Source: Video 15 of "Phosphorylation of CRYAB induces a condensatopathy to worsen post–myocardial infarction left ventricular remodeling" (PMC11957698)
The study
The authors ask how serine 59 of CRYAB affects its phase separation and its role in heart disease, using mutant proteins in cultured cells, knockin mice and the compound 25-hydroxycholesterol (25-HC).

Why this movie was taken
HEK293A cells were transfected with an optoDroplet construct, CRYAB fused to mCherry (red) and Cry2, a plant protein that self-associates under blue light. The variant is probably S59D (aspartate mimicking phosphorylated serine 59), one of a diluent/25-HC pair; this is probably the 25-HC member, but variant and treatment are not labelled. Live confocal imaging used 488 nm light to activate Cry2 and 561 nm to image mCherry; the assay compares 0 and 300 s of activation. One panel, no printed clock; frame interval not stated. Scale bar 20 µm.

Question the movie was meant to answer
How is the red CRYAB construct distributed in the cell, and does its distribution change, or not, during blue-light activation under this treatment?

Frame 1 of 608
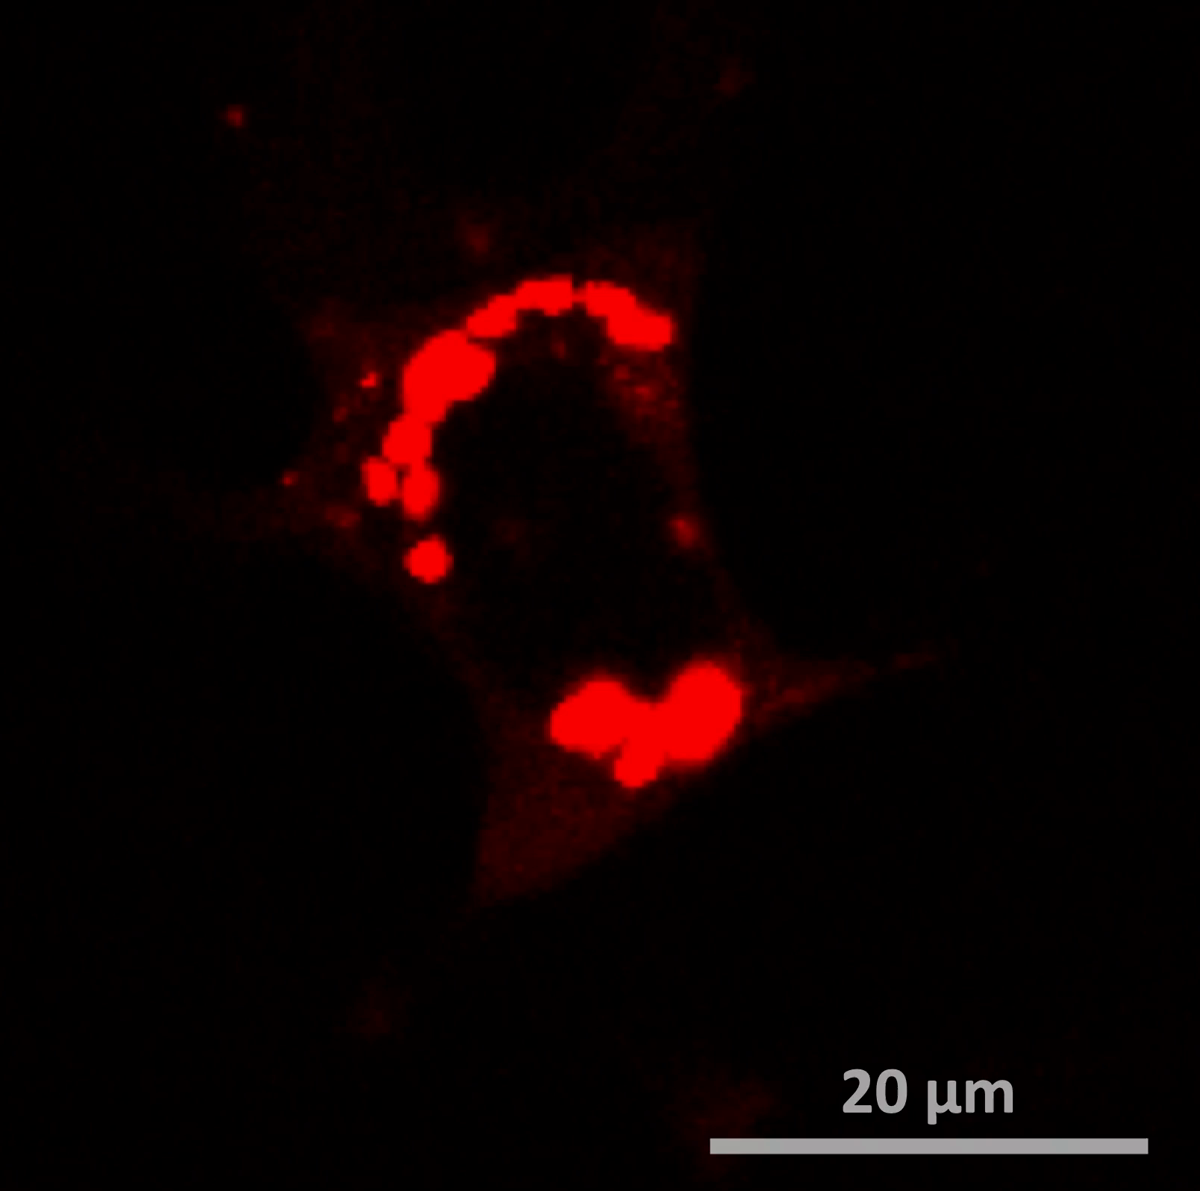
This HEK293A cell carries CRYAB fused to mCherry and Cry2. CRYAB is a small heat-shock chaperone that normally forms dynamic oligomers and holds unfolding client proteins; in purified protein the phosphomimetic S59D makes those oligomers smaller, about 434 against 579 kDa (PMC12204343). Blue light makes Cry2 self-associate, adding valency, so the assay asks how readily CRYAB condenses out of the cytosol. If this is S59D with 25-HC, the test is whether the sterol restrains condensation of the phosphomimetic form.

The cell is already strongly phase-separated or aggregated at the first frame. Most visible mCherry sits in bodies about 2–5 µm across, strung along one side of a dark oval that is probably the nucleus, with a lobed cluster some 9 µm wide at its opposite end. A thin pool remains in the cytoplasm, clearest in the corner beyond that cluster, along with a few small puncta. Beyond the chain's crest lies what is almost certainly a second cell: much fainter cytoplasm meets the first cell at a sharp border and curves around its own dark nucleus. It holds one hazy spot near the border and a punctum on each flank but no large bodies, which would fit lower expression. In the bright cell, the lobed, abutting bodies could be droplets stalled in fusion or gel-like aggregates; saturated signal hides their interiors. They may have formed before activation, through high expression or stray light, or in light delivered before this frame.

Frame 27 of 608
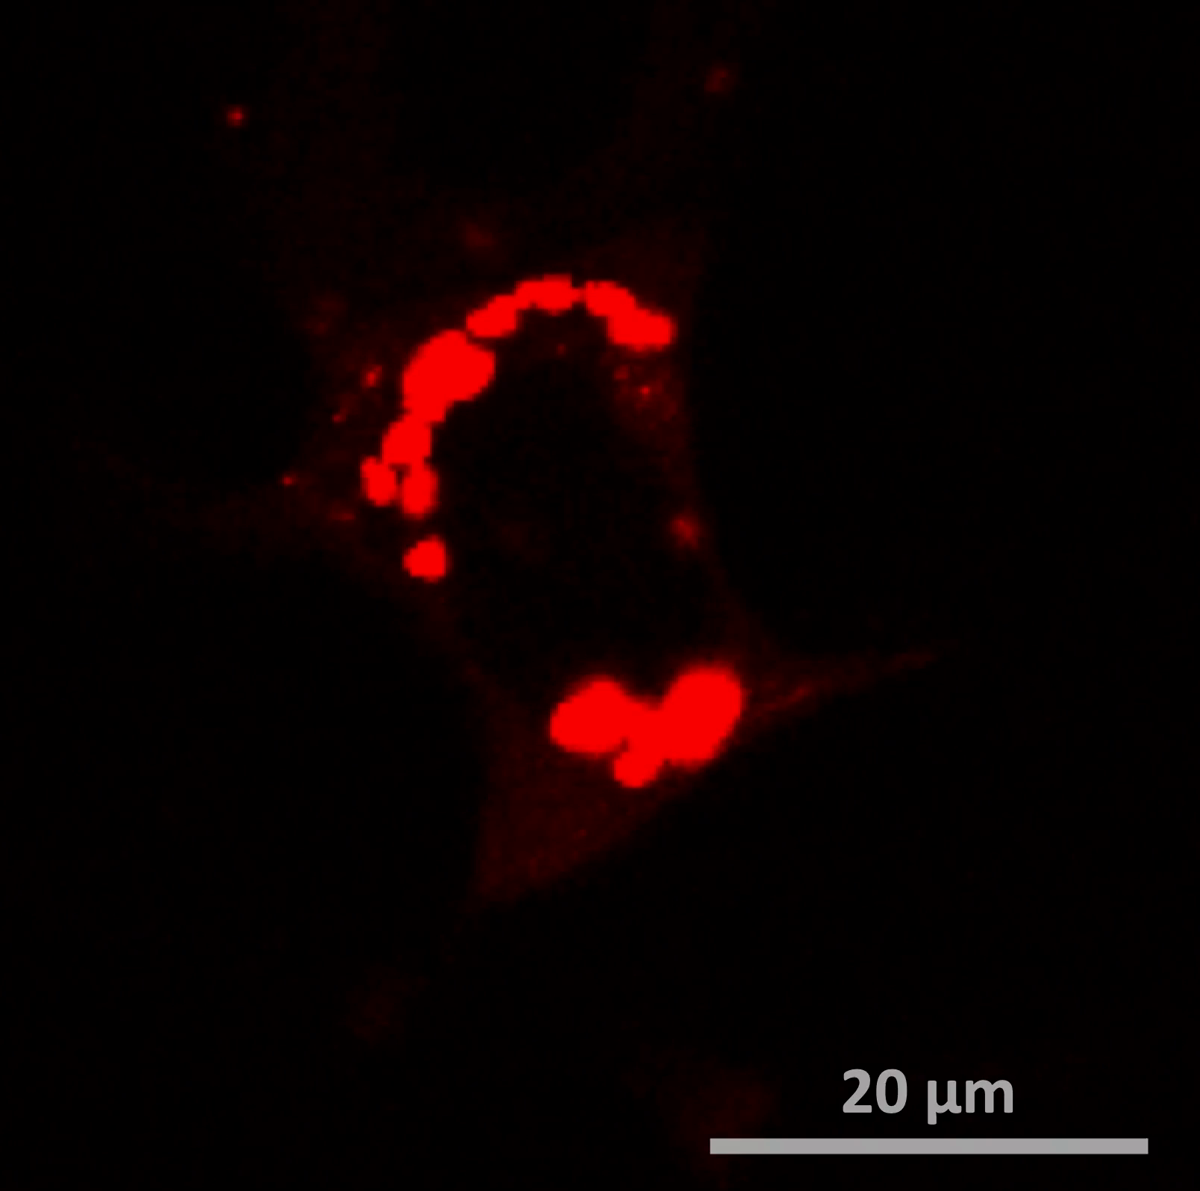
The large CRYAB bodies hold their size, spacing and lobed contacts, with no fusion, growth or dissolution. Neighbours that touch without rounding into one fit slow, viscous or gel-like material better than freely flowing droplets, but this interval is a single step between two acquired images, so it tests that only weakly, and saturation would hide exchange of molecules. The smallest large body now looks slightly angular, so its earlier roundness is weaker evidence for a liquid.

The visible change is in the dilute pool and small assemblies. Beside the nucleus, below the end of the chain, hazy signal has given way to a few sharper puncta, and the small puncta on the opposite flank have shifted. Cry2 may be clustering the remaining soluble CRYAB under blue light, but small particles drifting through the focal plane, or a difference in how the first image was compressed, could look the same. Continued gain in puncta alongside loss of haze would favour condensation. In the neighbouring cell, the haze and the hazy spot by the border persist.

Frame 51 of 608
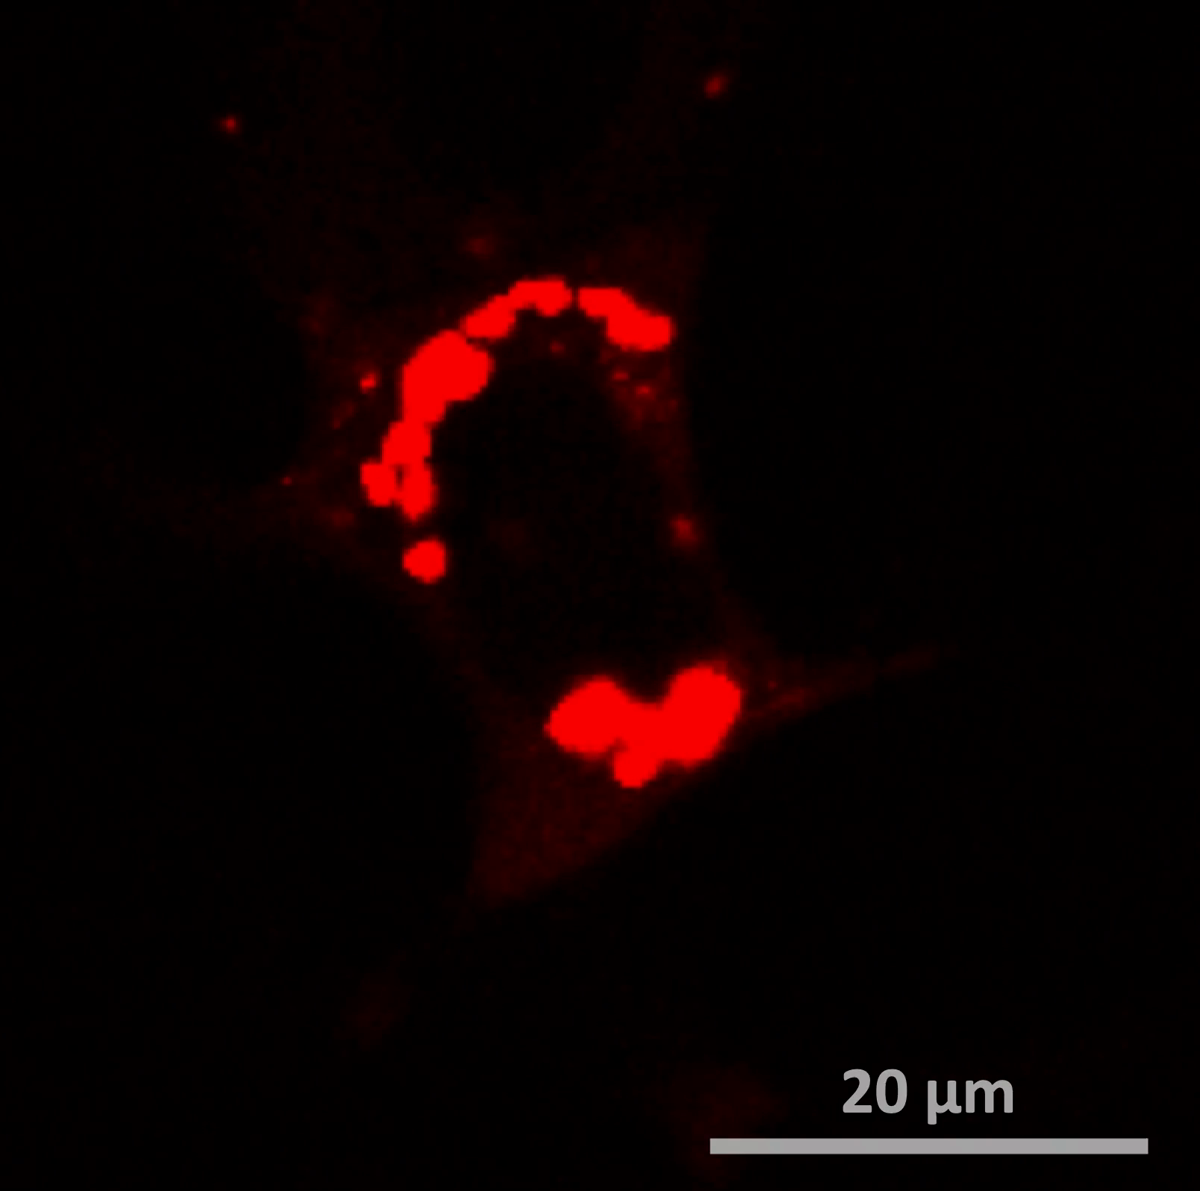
The large CRYAB bodies remain essentially arrested. They neither grow nor dissolve, and the lobed cluster keeps its clefts rather than rounding up. Near the crest of the perinuclear chain, two neighbours that almost touched now have a clear gap, the opposite of coalescence, though a small tilt or focus change could open it. At the chain's lower end, the tips of the two lobes now meet, turning the slit between them into a small enclosed hole. This slow jostling further favours viscous or gel-like material, but does not exclude molecular exchange.

The soluble pool shows no continued condensation. Beside the chain, one punctum brightens while others fade or blur, and haze persists around the puncta at the opposite flank. Such mixed changes fit small CRYAB assemblies moving through the optical section better than progressive Cry2-driven nucleation, so the earlier clustering idea is weakened. Any 25-HC effect cannot be judged without the diluent cell.

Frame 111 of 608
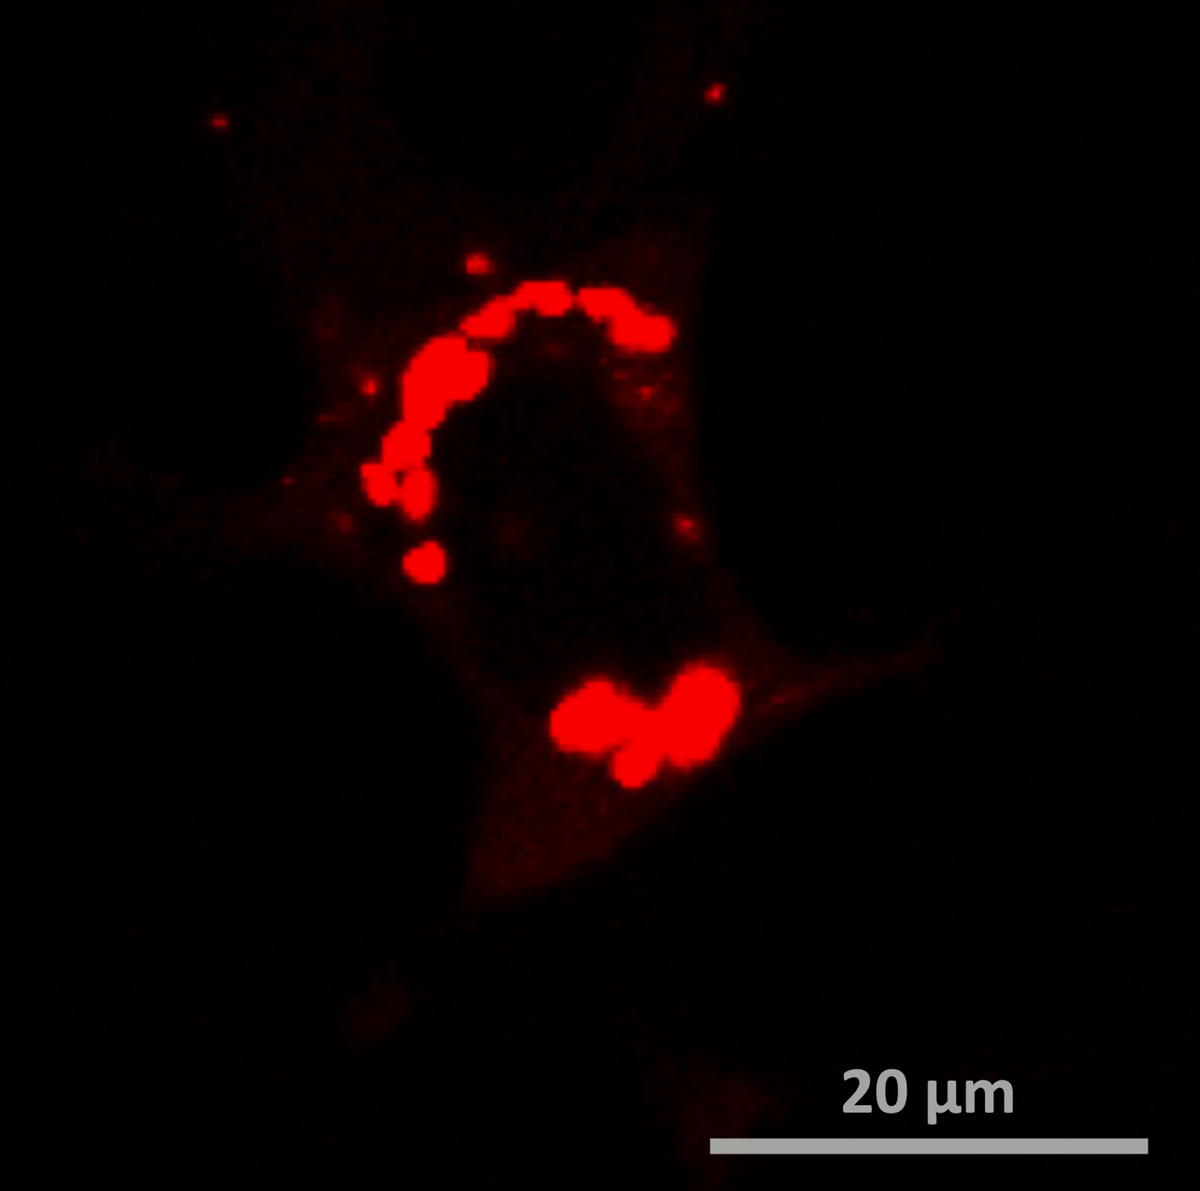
A small CRYAB assembly becomes bright in the neighbouring, dimmer cell while the large bodies of the main cell stay arrested. Just across the border from the chain's crest, the hazy spot becomes a sharp, bright punctum late in the interval, about 1 µm closer to the border. Because a dim object was already there, this is probably an existing particle moving into the focal plane, although rapid local condensation is not excluded. The puncta on that cell's two flanks support the first reading: one nearly vanishes and returns, while the other sharpens, dims and sharpens again. Diffusion or cytoskeletal transport could move them; the frames show no directed track.

The large bodies still neither grow nor dissolve, and the thin cytoplasmic pool, both beyond the lobed cluster and in the neighbour, persists without clear loss. Blue light is therefore not visibly driving more CRYAB into condensates in either cell. The gap at the chain's crest has opened and narrowed repeatedly without lasting contact, so jitter of adjacent bodies or tilt is the likeliest cause.

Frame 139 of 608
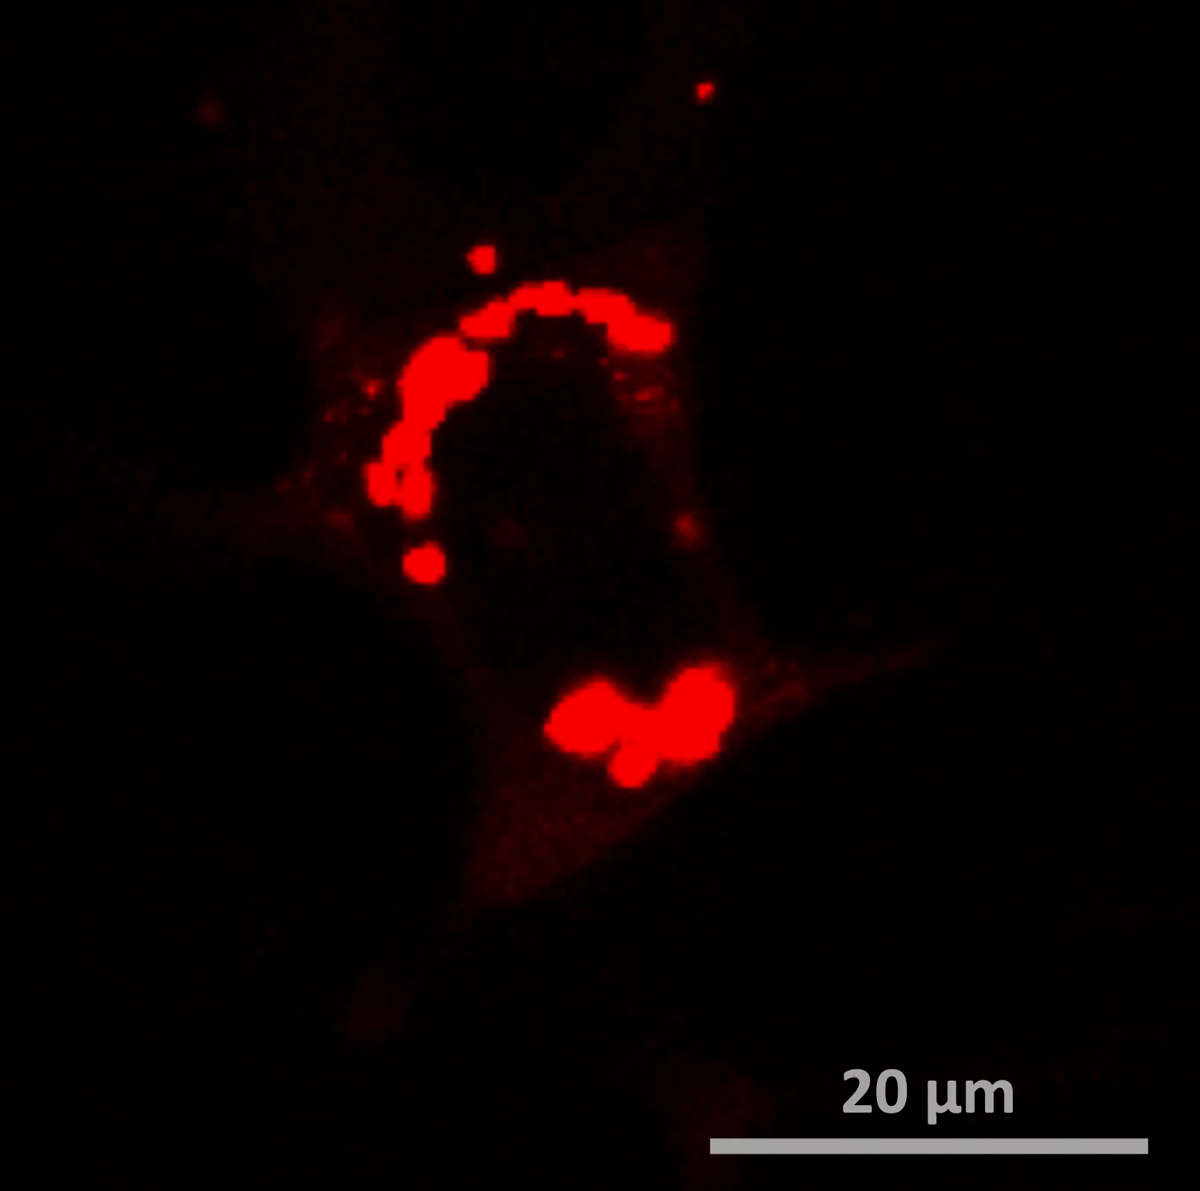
The mobile CRYAB particle in the neighbouring cell, close to its border with the main cell, now appears as a compact body about 1.3 µm across. It reaches this size and brightness early in the interval and then holds it while shifting only a few tenths of a micrometre. A quick gain followed by a plateau fits an existing assembly settling into the focal plane better than steady recruitment of soluble CRYAB, though saturation would hide further accumulation. The neighbour's other assemblies do not brighten together: the punctum on one flank flickers and nearly disappears while the other stays sharp, and the thin cytoplasmic pool in both cells shows no clear loss.

In the main cell, the two neighbouring large bodies at the crest touch late in the interval, bridged by a neck that reaches about 0.8 µm. This could be the start of adhesion or fusion, but the same gap has opened and closed before, and neither body has rounded up. The lobed cluster keeps its clefts, so the large bodies still behave as slow, viscous or gel-like material.

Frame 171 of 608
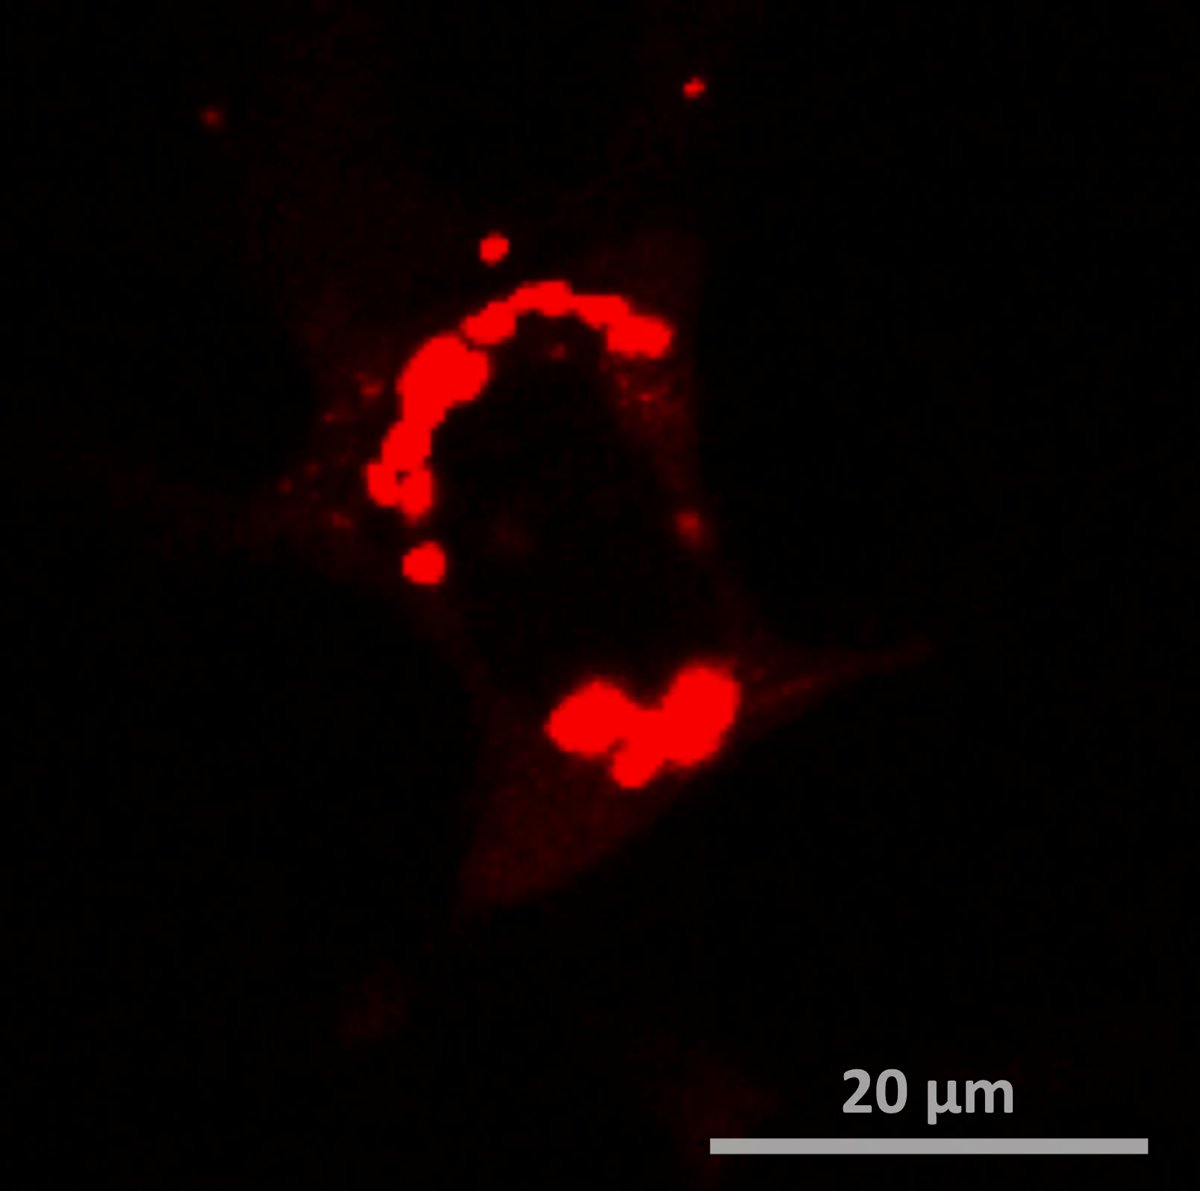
The CRYAB particle in the neighbouring cell wanders without visibly recruiting more protein. It shifts by a fraction of a micrometre, then steps about half a micrometre away from the border late in the interval, keeping its size near 1.3 µm. A membrane almost certainly lies between it and the main cell's chain, so its distance from the chain cannot report capture; confined diffusion or intermittent cytoskeletal transport inside its own cell could produce such motion. The large bodies stay in place, so drift of the whole field cannot account for it.

In the main cell, the two neighbours at the crest remain joined throughout. That makes adhesion or very slow fusion more plausible than at the last note, but both keep separate outlines. Elsewhere, the dimmer distal punctum of the neighbouring cell sharpens while a punctum beside the chain fades, and the thin cytoplasmic pool persists. Blue light is still not producing a visible net gain in condensed CRYAB.

